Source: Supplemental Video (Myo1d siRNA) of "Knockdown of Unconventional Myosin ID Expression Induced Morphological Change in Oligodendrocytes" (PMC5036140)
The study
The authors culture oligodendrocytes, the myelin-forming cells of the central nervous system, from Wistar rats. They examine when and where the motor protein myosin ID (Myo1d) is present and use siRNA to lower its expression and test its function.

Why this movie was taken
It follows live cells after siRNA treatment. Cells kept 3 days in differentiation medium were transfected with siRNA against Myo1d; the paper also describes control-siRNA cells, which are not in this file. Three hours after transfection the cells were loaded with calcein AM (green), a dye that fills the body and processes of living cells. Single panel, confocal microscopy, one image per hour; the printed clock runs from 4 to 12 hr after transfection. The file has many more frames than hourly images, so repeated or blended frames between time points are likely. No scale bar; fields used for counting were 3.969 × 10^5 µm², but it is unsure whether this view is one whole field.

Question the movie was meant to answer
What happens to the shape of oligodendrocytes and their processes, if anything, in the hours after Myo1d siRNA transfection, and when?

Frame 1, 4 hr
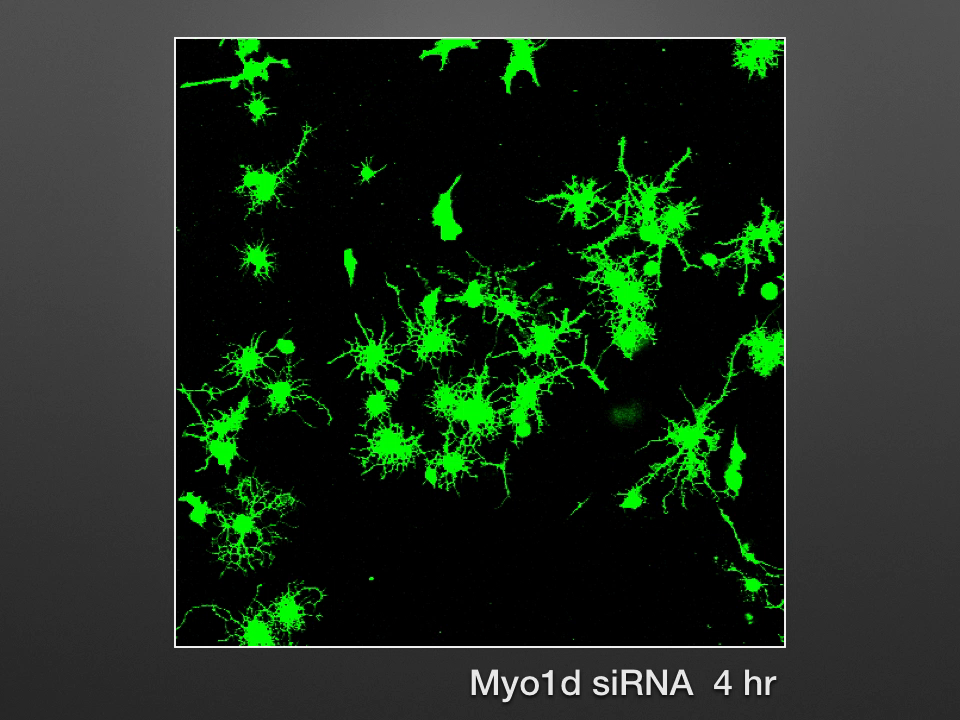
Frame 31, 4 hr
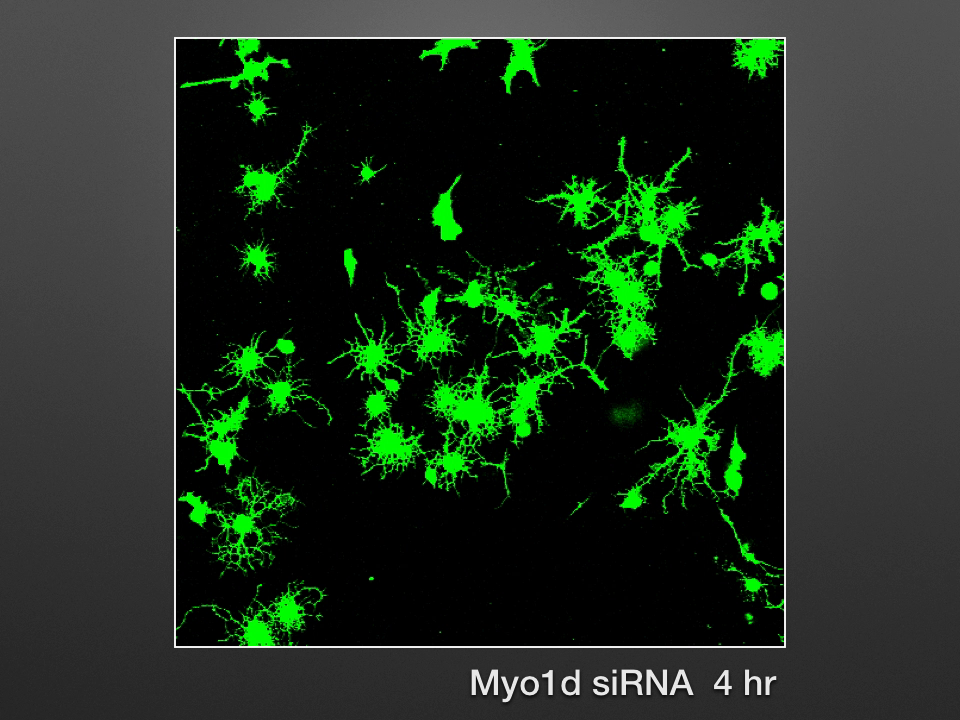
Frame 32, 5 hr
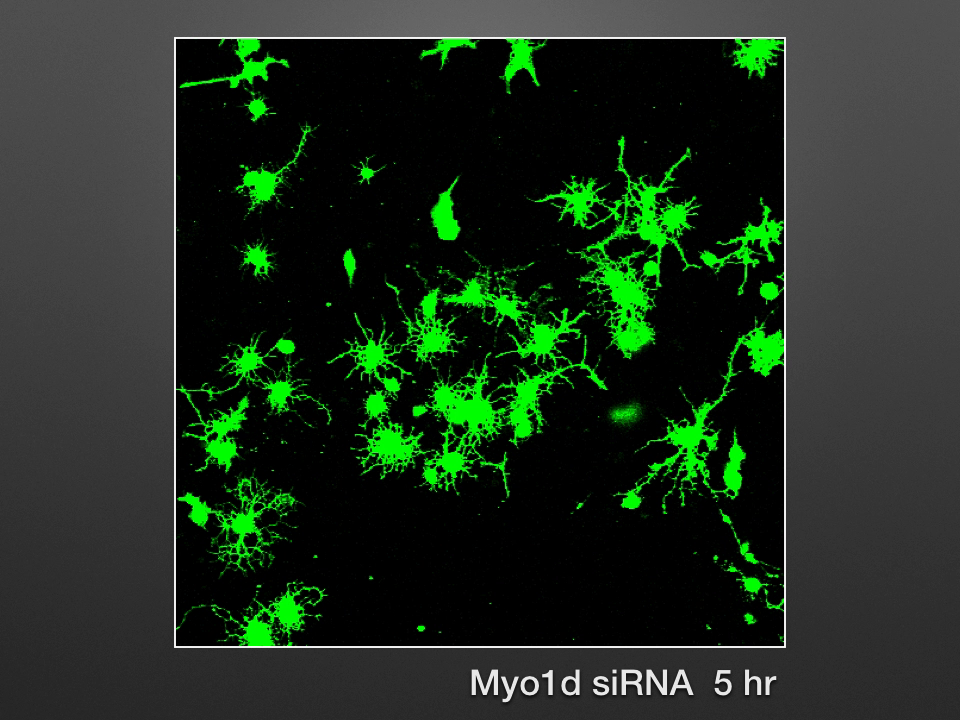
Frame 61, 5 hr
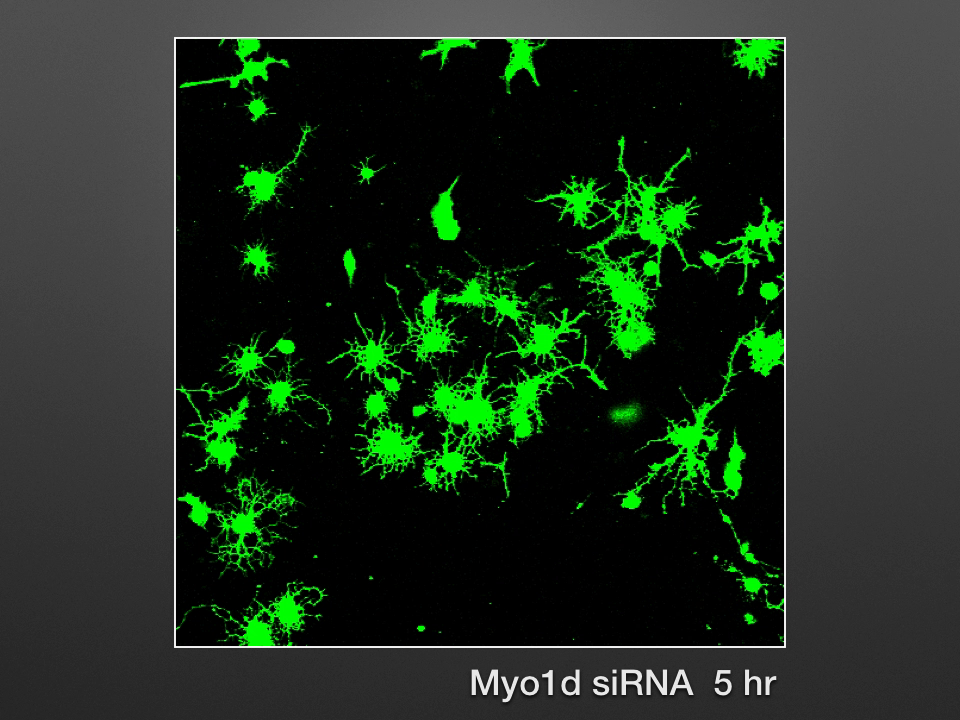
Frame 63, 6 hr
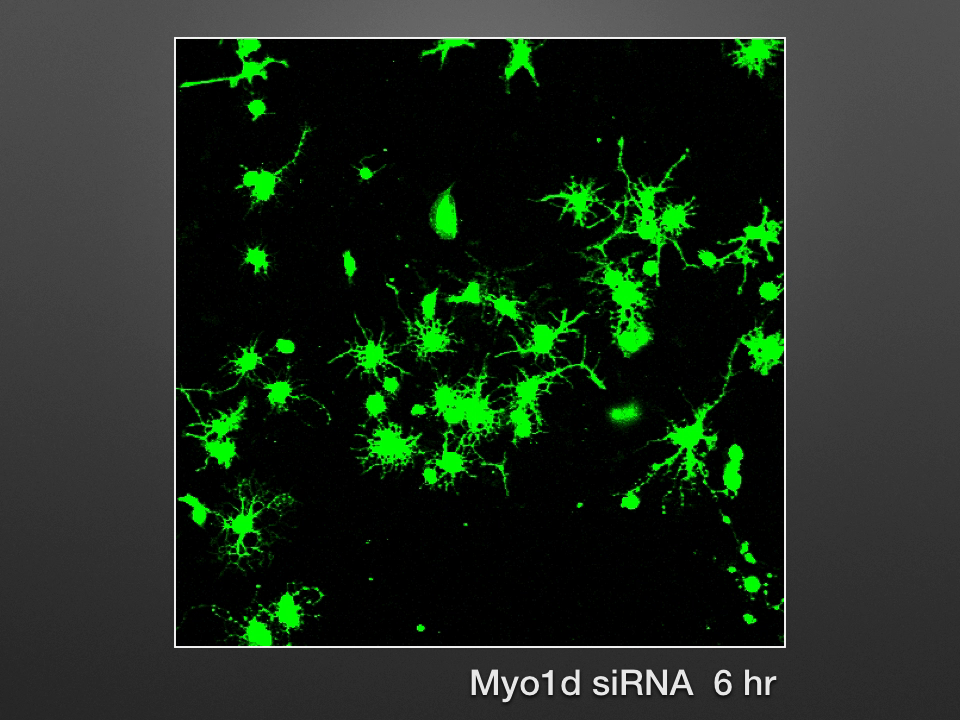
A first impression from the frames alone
Processes of what appears to be one cell fail hours apart, so failure may be decided branch by branch. Frames: the downward process has swellings at 4 hr and its links are broken at 6 hr. The equally long, thin process to the neighbour is still continuous then, becomes beaded at 7-9 hr and has almost gone only at 11-12 hr. The soma stays filled throughout. Inference: siRNA uptake, maturity and whole-cell stress are shared within one cell, so they cannot explain this spread. A local property must matter, such as microtubule continuity, contact with a neighbour, local mitochondria or membrane tension. Established knowledge: injured axons and dendrites can degenerate compartment by compartment. A compartment-level pruning programme in oligodendrocytes would be a more specific reading than general collapse. Caveat: the downward process passes close to the spindle cell, so its parent cell is not certain.

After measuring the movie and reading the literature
Two arms break apart; shared cell not shown
In this film of dying myelin-forming cells, two long arms break one to two hours apart but cannot be shown to belong to one cell, and although arms within most cells fade at different hours, the film cannot tell a local decision from thin, dim arms simply dropping out of view first.

The claim needs two things: that both processes belong to one cell, and that their timing differs more than general collapse would give. Neither can be shown from this file.

The breaking itself is real. In nine hourly stills the downward strand is swollen at 4-5 h and broken at 6 h, while the process to the right-edge neighbour is then continuous, beads at 7-8 h and is mostly gone by 10-12 h. On any single rule the lag is one to two hours.

The shared cell is not shown. At 4 h the route from the large cell's twig to the strand is fully dark for 2 px, then follows a faint thread; by 5-6 h about 7 px are dark. Two visible links measured the same way stay lit at 4 h. The strand tapers toward the large cell and thickens away from it into two swellings with tails. I favour a second cell at about 65%; a link cut just before imaging remains possible.

Processes that do join the large cell also fade at different hours: fine twig 7 h, branch 9 h, stem 11 h. Across the field, 18 of 21 automatically assigned cells span 2 h or more. Wider segments are lost later (rho 0.45, 147 segments), in 11 of 16 testable cells with 2 opposed. I first read this as thickness deciding the order. My further test weakens that: when starting brightness is held constant the width effect disappears, and break or beading scores relative to each segment's own brightness do not follow width. Thin and dim go together here and the display is saturated, so part or all of the order may be optical.

This does not rescue a branch-by-branch decision. Branches of one cell are no more alike than branches of different cells, and a one-hour cell effect would have been detected, which leaves room for local control. But hourly stills and automatic cell assignment in a crowded field would scatter the times in the same way. Mechanism is untested.

In the control movie only 14 of 129 segments fail, against 137 of 147 here; by eye the few failing cells also lose fine processes before the body.

The paper reports retraction from 6 h, and its Figure 6 shows fine branches lost while stems remain, without comment. Loss of processes with the cell body intact, and branches of one cell behaving differently, are known. What remains new is small: a timing difference between branches in dying cells, cause unknown.

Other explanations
1. Branch-specific failure (first reader). For: 18 of 21 cells span 2 h or more; cell identity explains no more than chance at level 60 (eta2 0.15, null 0.17, p 0.64; power 0.85 for a 1 h SD cell effect, only 0.31 for 0.5 h); break scores do not follow width. Against: the named pair is not shown to be one cell; hourly sampling and watershed mis-assignment in a crowded field give the same scatter. About 15%.
2. Mostly optical: calcein leak or dimming with a saturated display and fixed threshold. For: brightness absorbs the width effect; background rises 0 to 3. Against: discrete bright beads separated by dark links, and rounding of cell bodies. About 20%.
3. Contact with a neighbour preserves the NE process. Against: the SE branch touching the spindle cell fell below half at 8 h, the same as NE (level 100). One pair only; about 3%.
4. Focus change: neighbouring structures stay sharp in the same stills. About 2%.

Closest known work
PMC3676349 (opened by passages) is nearest: cultured rat oligodendrocytes lose processes (cutting, NMDA) while the soma stays intact, and regrow them; 5 of 7 traced cells did so. Same: process fate separate from soma. Differs: other insults, reversible, no branch-to-branch comparison in what I read.
PMC6912162 (opened by passages): in living zebrafish, processes of one oligodendrocyte form, grow or retract at the same time. Same: branches of one cell differ, including retraction. Differs: normal sheath formation, not degeneration.
PMC5036140 (opened): this movie; retraction counted per cell.
PMC6660054 (abstract only): calcein imaging of ammonia-induced neurite rupture; different cell.
Left as new: only the timing of breaks between branches in dying oligodendrocytes after Myo1d siRNA, with cause untested.

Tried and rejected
Thickness as a proven cause: withdrawn, because starting brightness removes it and relative break scores do not show it. A 5-8 px gap at 4 h: corrected to 2 px fully dark plus a faint thread. Dying back by distance from soma: rho 0.03. Whole-cell synchrony: no excess similarity; simulated 1 and 2 h cell effects detected with power 0.73-1.0, 0.5 h effects only 0.21-0.49. Width rule in control: too few failures. A path measurement on a small control cell used wrong coordinates and is discarded; only the images of a check are used. Searches on beading and thickness returned no oligodendrocyte paper. Not possible here: tracing by membrane label, microtubule or calcium imaging, unsaturated raw data, sub-hour sampling.

